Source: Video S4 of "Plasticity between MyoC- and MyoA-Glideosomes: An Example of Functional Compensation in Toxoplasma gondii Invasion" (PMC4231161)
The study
The authors examine the actomyosin machinery (glideosome) in the pellicle of Toxoplasma gondii tachyzoites, which live inside host cells. They tag, delete or deplete its components and test parasite growth, gliding, invasion and egress (exit from the host cell).

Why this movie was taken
It is one of a set of induced egress assays comparing parasite strains with and without anhydrotetracycline (ATc). Here the strain is GAP45-iKO, in which ATc switches off GAP45, a pellicle protein that recruits the motor myosin A. The frame label reads 'GAP45-iKO +ATc'. The paper says egress was stimulated with the calcium ionophore A23187; when it was added relative to the clock is not stated. Single panel, greyscale transmitted light, no fluorescent marker, infected host-cell layer (host type not stated for this movie; the paper uses human foreskin fibroblasts and Vero cells). The printed clock (minutes:seconds) runs from 00:00 to 14:58. The caption says two frames per second, but about 450 distinct images over this time suggest one every 2 s. Scale bar 10 µm.

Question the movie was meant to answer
What do the parasites and their host cells do during the induced egress assay when GAP45 is depleted?

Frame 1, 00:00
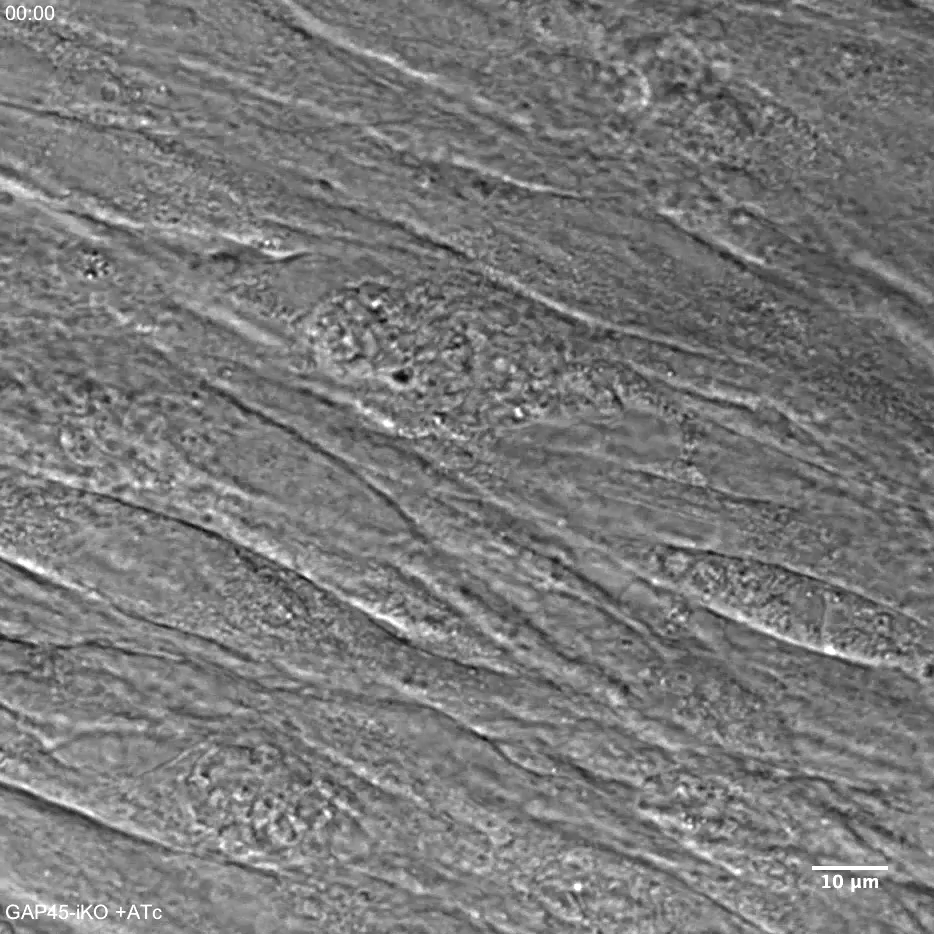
Toxoplasma tachyzoites divide inside a parasitophorous vacuole within the host cytoplasm, and they must breach both the vacuole membrane and the host membrane to leave. From other work, a rise in parasite calcium, which A23187 imposes, triggers microneme secretion. The released perforin-like protein PLP1 damages the vacuole membrane, and secreted adhesins give the parasite grip. Myosin A, anchored in the pellicle between plasma membrane and inner membrane complex, then pulls on actin to drive gliding. GAP45 bridges that space and recruits the motor, so its depletion asks which steps of egress survive when the motor is poorly anchored: membrane damage, host-cell collapse, or parasite dispersal.

At the start the host layer is intact. Long, flat, aligned cells, probably fibroblasts, remain spread with continuous borders. Several hold coarse granular swellings: the largest spans about 45 µm near the centre, with a rounded, lobed cluster at its end, and another about 20 µm across lies in a cell near the lower left. These are probably parasite-filled vacuoles, though crowded host organelles could look similar and single tachyzoites are not clearly resolved. No free parasites or collapsed host cells are evident, so egress has not visibly begun. One still frame cannot show whether the ionophore is already acting.

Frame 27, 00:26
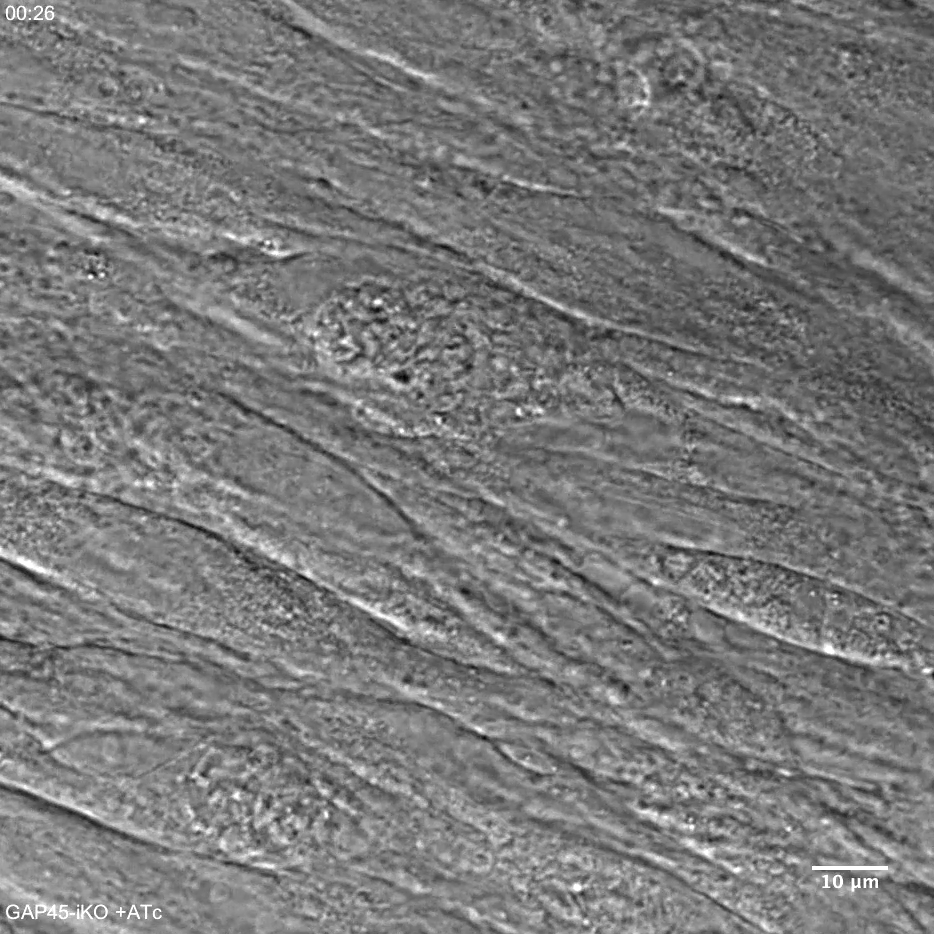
The infected layer stays intact over these 26 seconds, so neither parasite escape nor host-cell collapse has visibly begun. The host fibroblasts remain spread with unbroken borders, and the granular parasite-like clusters keep their positions and outlines. Only small granules shift, including in the slender, thick-edged cell to the right, which fits ordinary organelle movement in a living host cell.

Within the central swelling, a cobbled, rounded mass about 20 µm across now reads most clearly at one end, similar in size to the lower-left cluster. The rest of the swelling, toward its tapered end, could hold more parasites or be granular host cytoplasm pressed against the vacuole. A slight focus change could sharpen the boundary between the two, so it is not evidence that parasites have rounded up or begun moving.

This quiet period cannot yet be blamed on GAP45 loss. Calcium may not have risen yet, or microneme secretion and membrane damage may be under way without a visible sign.

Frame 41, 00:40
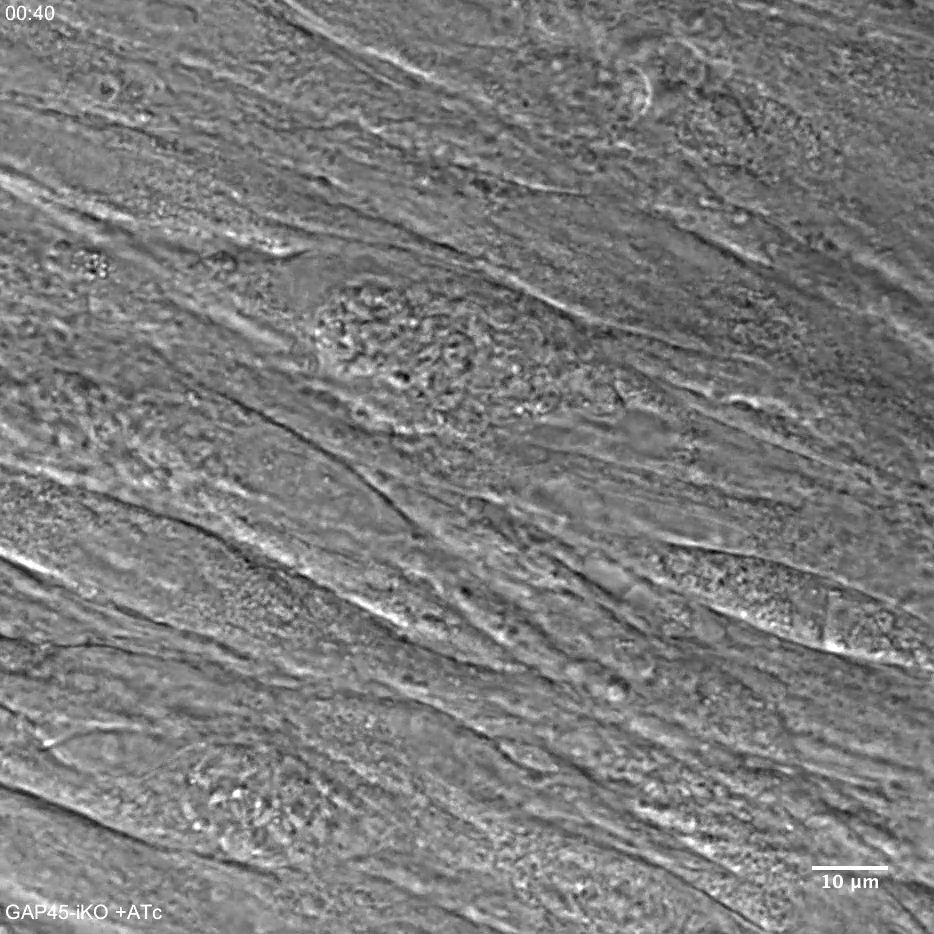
The parasites remain enclosed and their host cells uncollapsed at 40 seconds, so there is still no visible breach of vacuole or host membrane. The central and lower-left clusters keep their footprints, and no crescent-shaped parasite pushes out from either. The fibroblasts keep their long, stretched borders, which suggests that their attachments and cortical tension are holding.

The slender cell to the right also keeps its outline. A fine line across it and a small round body in the neighbouring cytoplasm look sharper, while the texture of the central cluster looks finer. Because contrast shifts across much of the layer at once, a small focus change explains this better than new blebs or parasite movement.

Transmitted light cannot show calcium or microneme release, so secretion and PLP1 pore formation could be starting unseen. The stillness therefore fits either a stimulus that has not yet acted or parasites already activated but unable to move well, and cannot yet separate the two.

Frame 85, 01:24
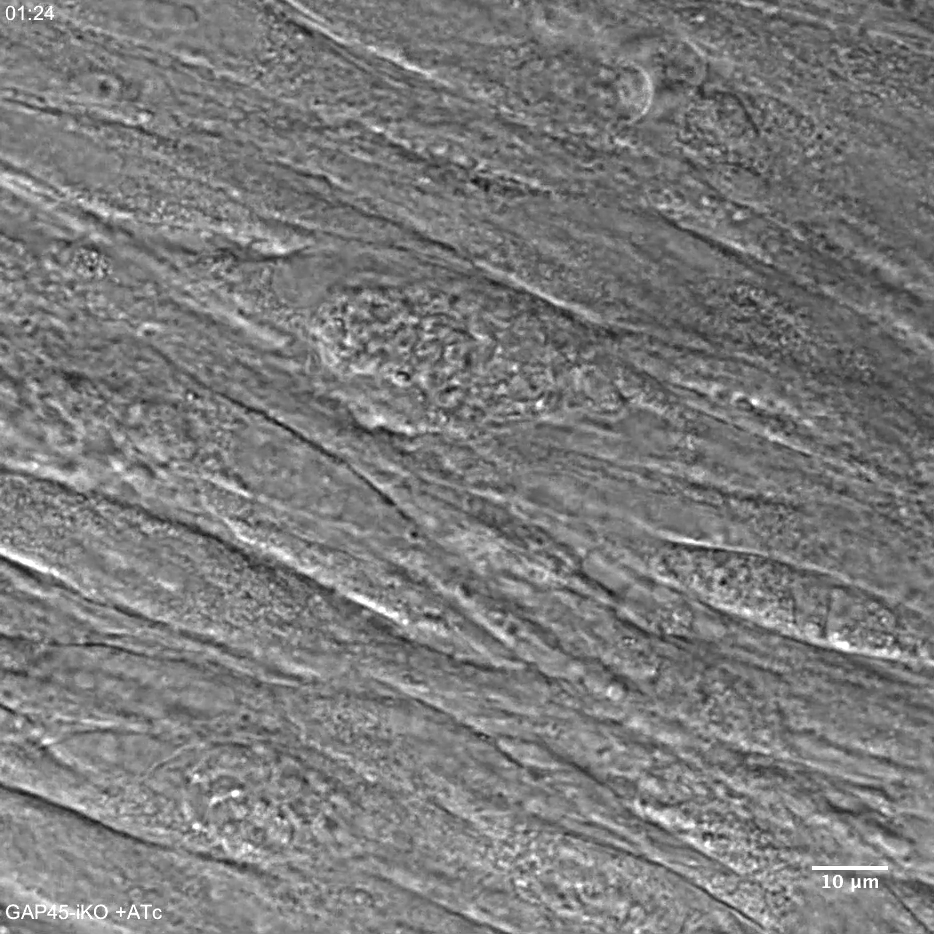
The infected layer still holds together at 1 min 24 s: parasites have not visibly left a vacuole, and no host fibroblast has retracted or rounded up. The aligned host borders stay continuous, implying that adhesion and cortical tension persist. The presumed parasite clusters remain in place.

Late in the interval the lower-left cluster loses some of its coarse texture and shows fine curved outlines, while granular cytoplasm left of centre flattens. Contrast changes in neighbouring cells too, so a focus shift explains this better than vacuole breakdown or parasites turning inside. In the central cell, coarse granules now also stand out in the tapered part beside the rounded mass, so parasites could occupy much of the swelling rather than only its rounded end.

Any calcium response or PLP1 damage is therefore either absent or too subtle to see here. Without the ionophore's time of addition, this delay cannot be assigned to poor myosin A anchoring.

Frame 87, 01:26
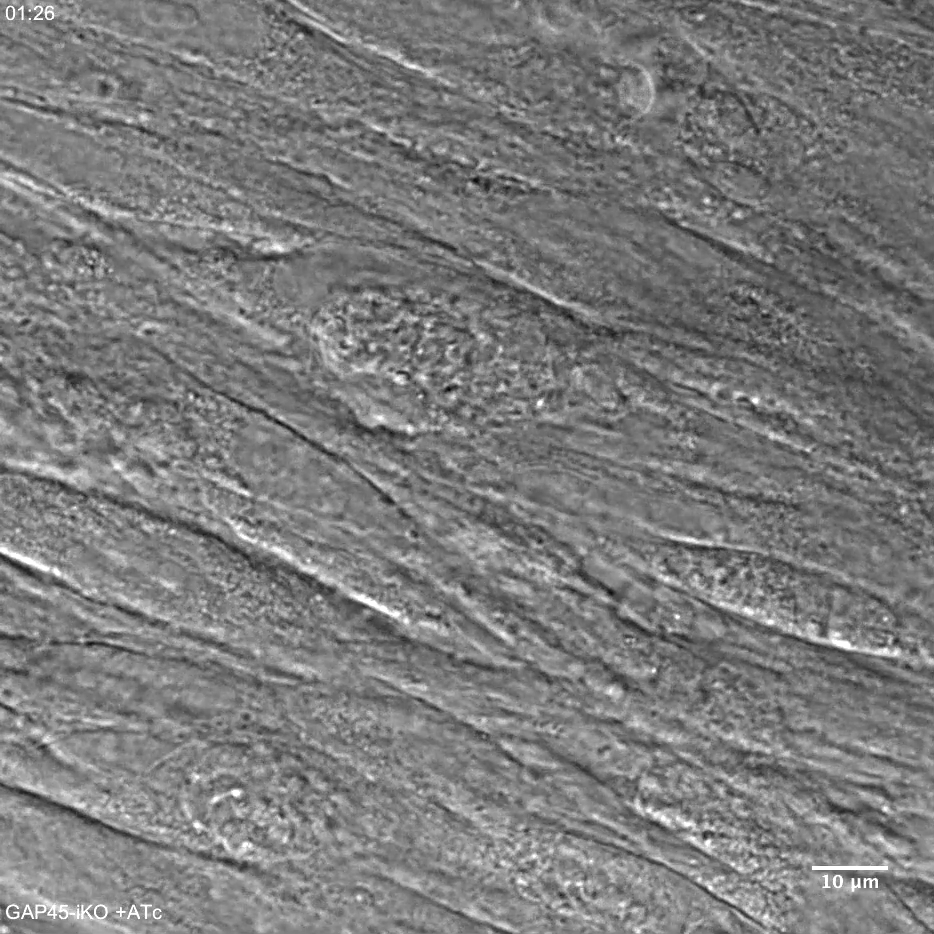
The parasites and host cells do not visibly change in these two seconds. The presumed vacuoles stay closed, and the fibroblasts keep their stretched, continuous borders. In the central cell, the rounded end of the granular mass holds its outline while the coarse granules toward the tapered end look smoother. The small granule cluster in the cell to its upper left also blurs. Such scattered changes, without any displaced border, fit a slight focus shift plus ordinary organelle jitter better than parasites moving or a vacuole membrane giving way.

The tapered end's coarse texture therefore depends partly on focus and is weak evidence for parasites there. Gliding tachyzoites typically move at around a micrometre or more per second in other work, so an active exit could show even in two seconds. None is seen, but so short an interval says little about GAP45 loss, and calcium signalling or microneme secretion would be invisible here.

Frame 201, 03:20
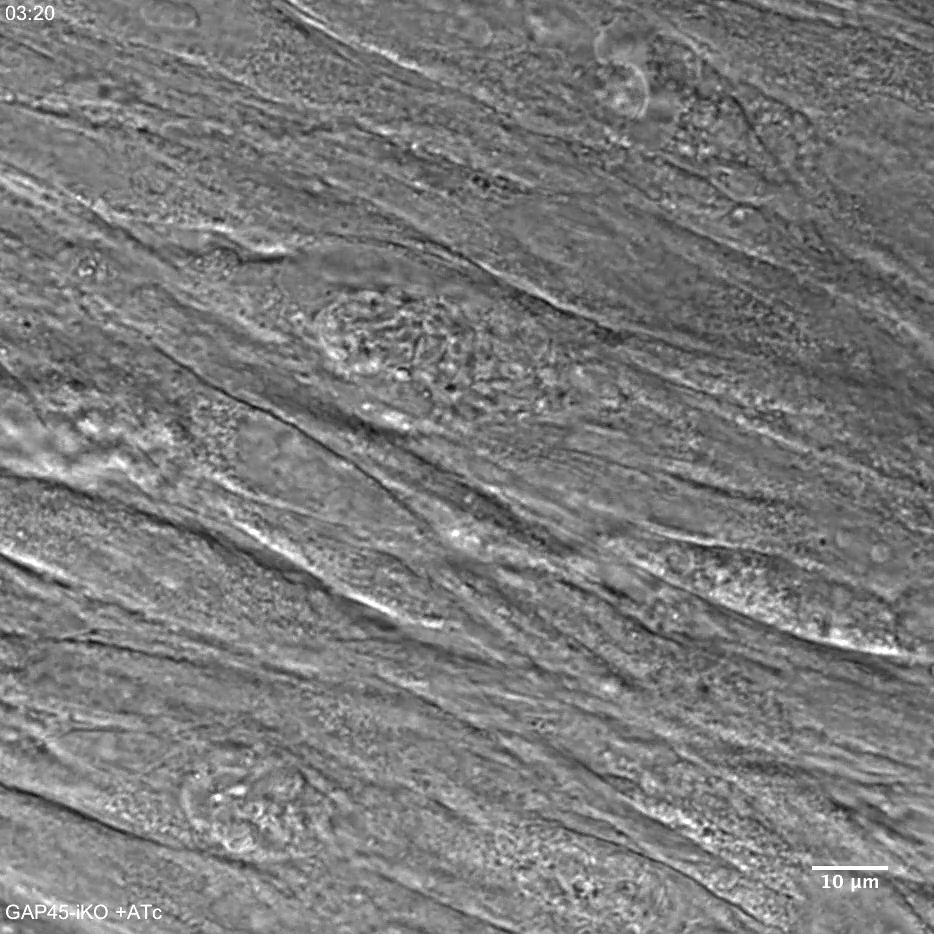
Host cells are now slowly changing shape, but the parasites have not visibly escaped. From about 02:04 the border between the central infected cell and the slender cell to its right rearranges, and by 02:42 a continuous dark fold runs below the central mass and persists. The granular mass near the left margin also turns coarser and brighter than its neighbours, as a cell thickening there would. At the upper right, a second rounded outline is clear beside the existing round body by about 02:24, resembling a membrane bleb. These local, lasting changes are harder to explain by focus alone. A23187, if already present, could raise calcium in host cells too, so actomyosin contraction and weakened cortical attachment are probable causes, as is early membrane damage by parasites.

The central mass keeps its place, but its lower edge fades and its coarse grains give way to fine, elongated outlines. Packed tachyzoites would look like this, though contrast has changed as well. No crescent-shaped parasite leaves, which fits a loss of active exit without GAP45 but does not prove it.

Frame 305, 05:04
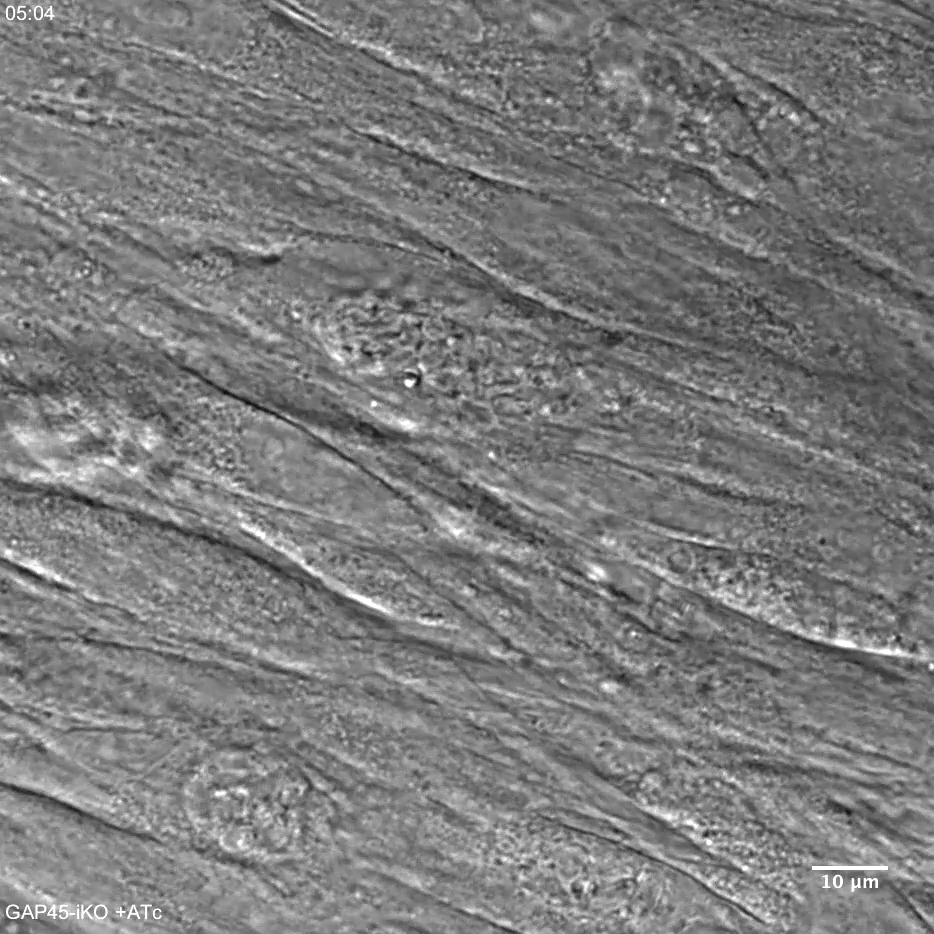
The parasites stay in their presumed vacuoles past five minutes, and the host fibroblasts stay spread. The central mass and the lower-left cluster keep their positions, with no crescent-shaped body outside either. The fold below the central mass persists, so the earlier rearrangement of the host border has held without progressing to retraction. The mass near the left margin keeps brightening relative to the layer, so that cell is probably thickening.

At the upper right, the paired rounded outlines gradually fade, though focus also drifts, so my bleb reading is less secure. By 05:04 a small granule at the lower edge of the central mass, present since the start, has become strongly refractile. At about 2 µm it is too small for a whole tachyzoite and is probably a lipid droplet or dense vesicle.

In the paper's movie of this strain without ATc, parasites leave between about 03:30 and 04:12 on that movie's clock. The confinement here is therefore already longer, although the ionophore may not have been added at the same clock time. It fits an egress block without GAP45, but would fit equally well with vacuole membranes not yet breached.

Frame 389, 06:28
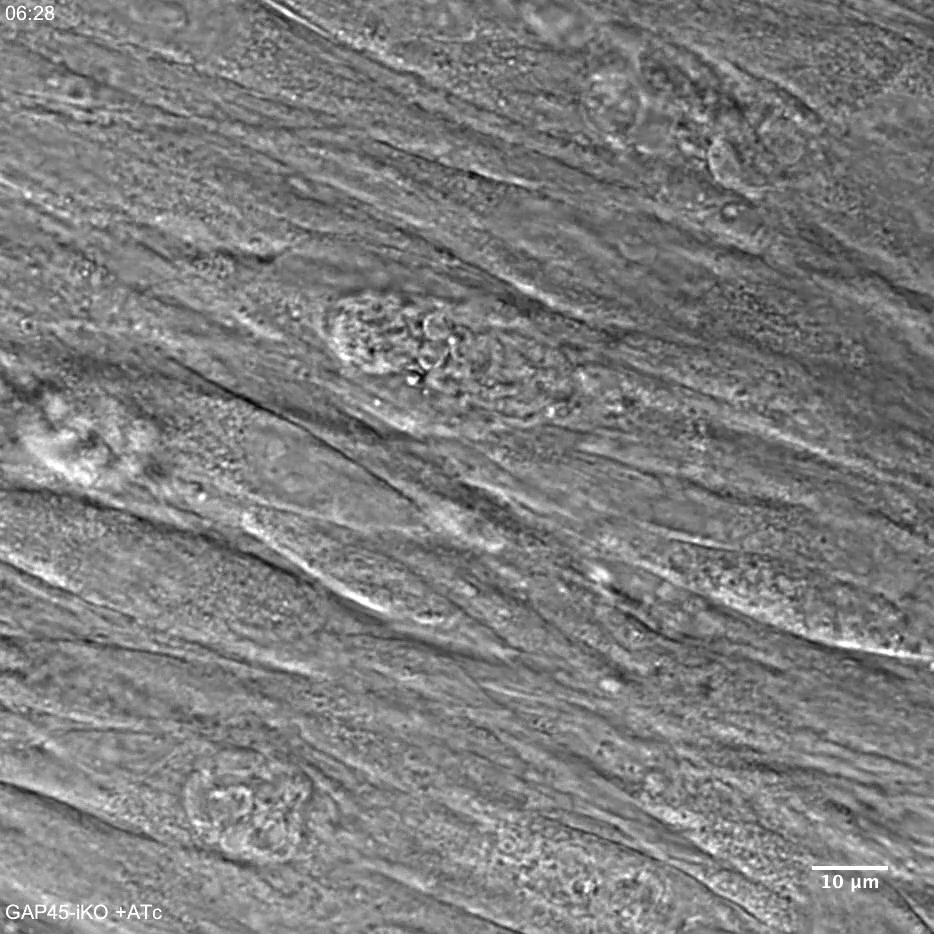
The infected cells now show local, lasting changes around their vacuoles, but no parasite has visibly escaped. In the central mass, the grains at the rounded end stand out progressively from about 05:18, and small rounded outlines 3 to 5 µm across gather beside the refractile granule by 06:00 and remain. Contrast within the central mass rises steadily while that of the lower-left cluster does not, so focus drift is a poor explanation. At the upper right, a smooth, curved body about 7 µm long becomes distinct between about 05:20 and 05:46, where a fainter elongated outline already lay. The mass near the left margin draws into a more compact, rounded form.

Probably parasites that were packed out of sight are separating and becoming individually visible, as membranes weaken under PLP1 damage or calcium entry; blebs or swelling host vesicles could look similar. In the paper's movie of a related strain lacking GAP80 and depleted of GAP45, packed vacuoles likewise resolve over minutes into plump bodies that stay put. The curved body also does not travel. Local damage without dispersal would fit loss of active exit after GAP45 depletion. The paired rounded outlines have sharpened again, so their earlier fading was probably focus rather than bleb retraction.

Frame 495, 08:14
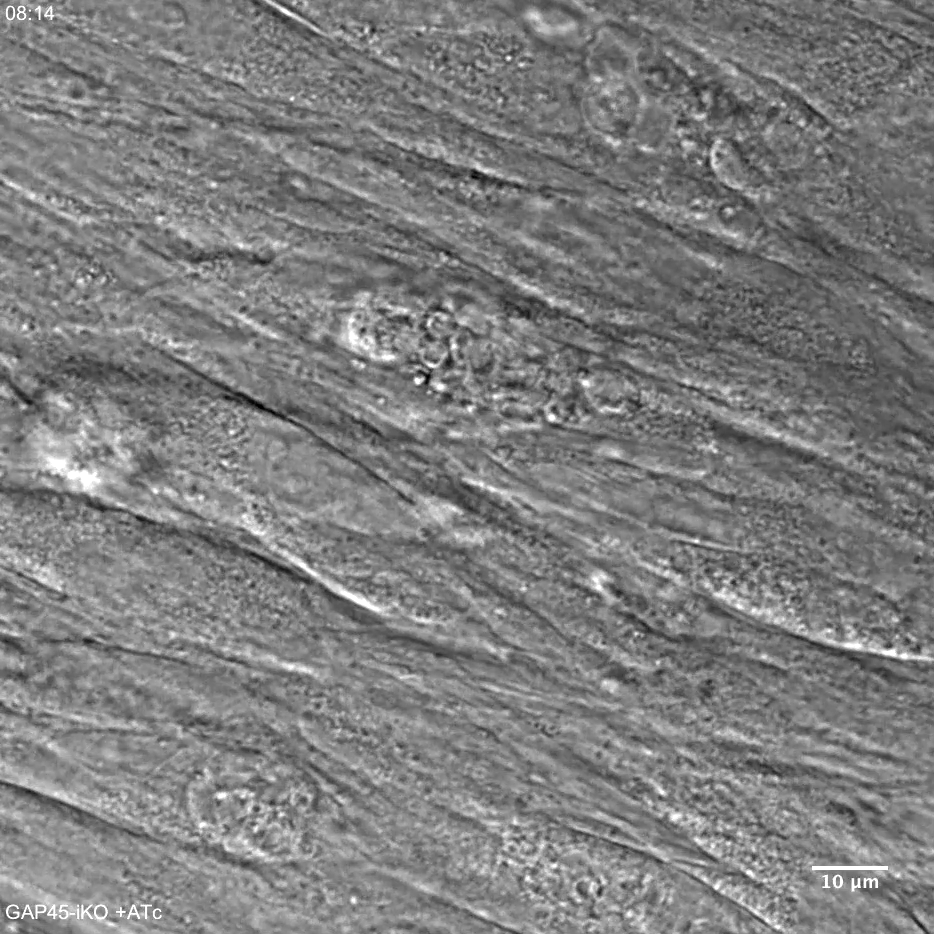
The central infected cell is now rearranging its contents along its long axis, still without visible parasite dispersal. Its granular mass reaches several micrometres farther into the tapered side, where small rounded outlines become clear from about 07:40, at a spot that held only bright grains before. The opposite, rounded end draws inward steadily, by roughly 2 to 3 µm over the interval. Vacuole contents may be spreading through a weakened membrane, or host cytoplasm may be contracting around them; movement of a micrometre or two per minute fits either better than vigorous gliding. The refractile profiles between the two ends persist, so they are real structures, probably vesicles or parasites seen end-on.

At the upper right, another rounded outline becomes clear above the earlier pair, while the curved body stays put. That lack of travel favours a bleb or a trapped, immobile parasite over active exit. The mass near the left margin loses its dark gaps and keeps brightening, yet it stays compact with a dark edge, so that cell is probably still rounding up and rising above the focal plane. Neighbouring fibroblasts remain spread, so the changes are still local.

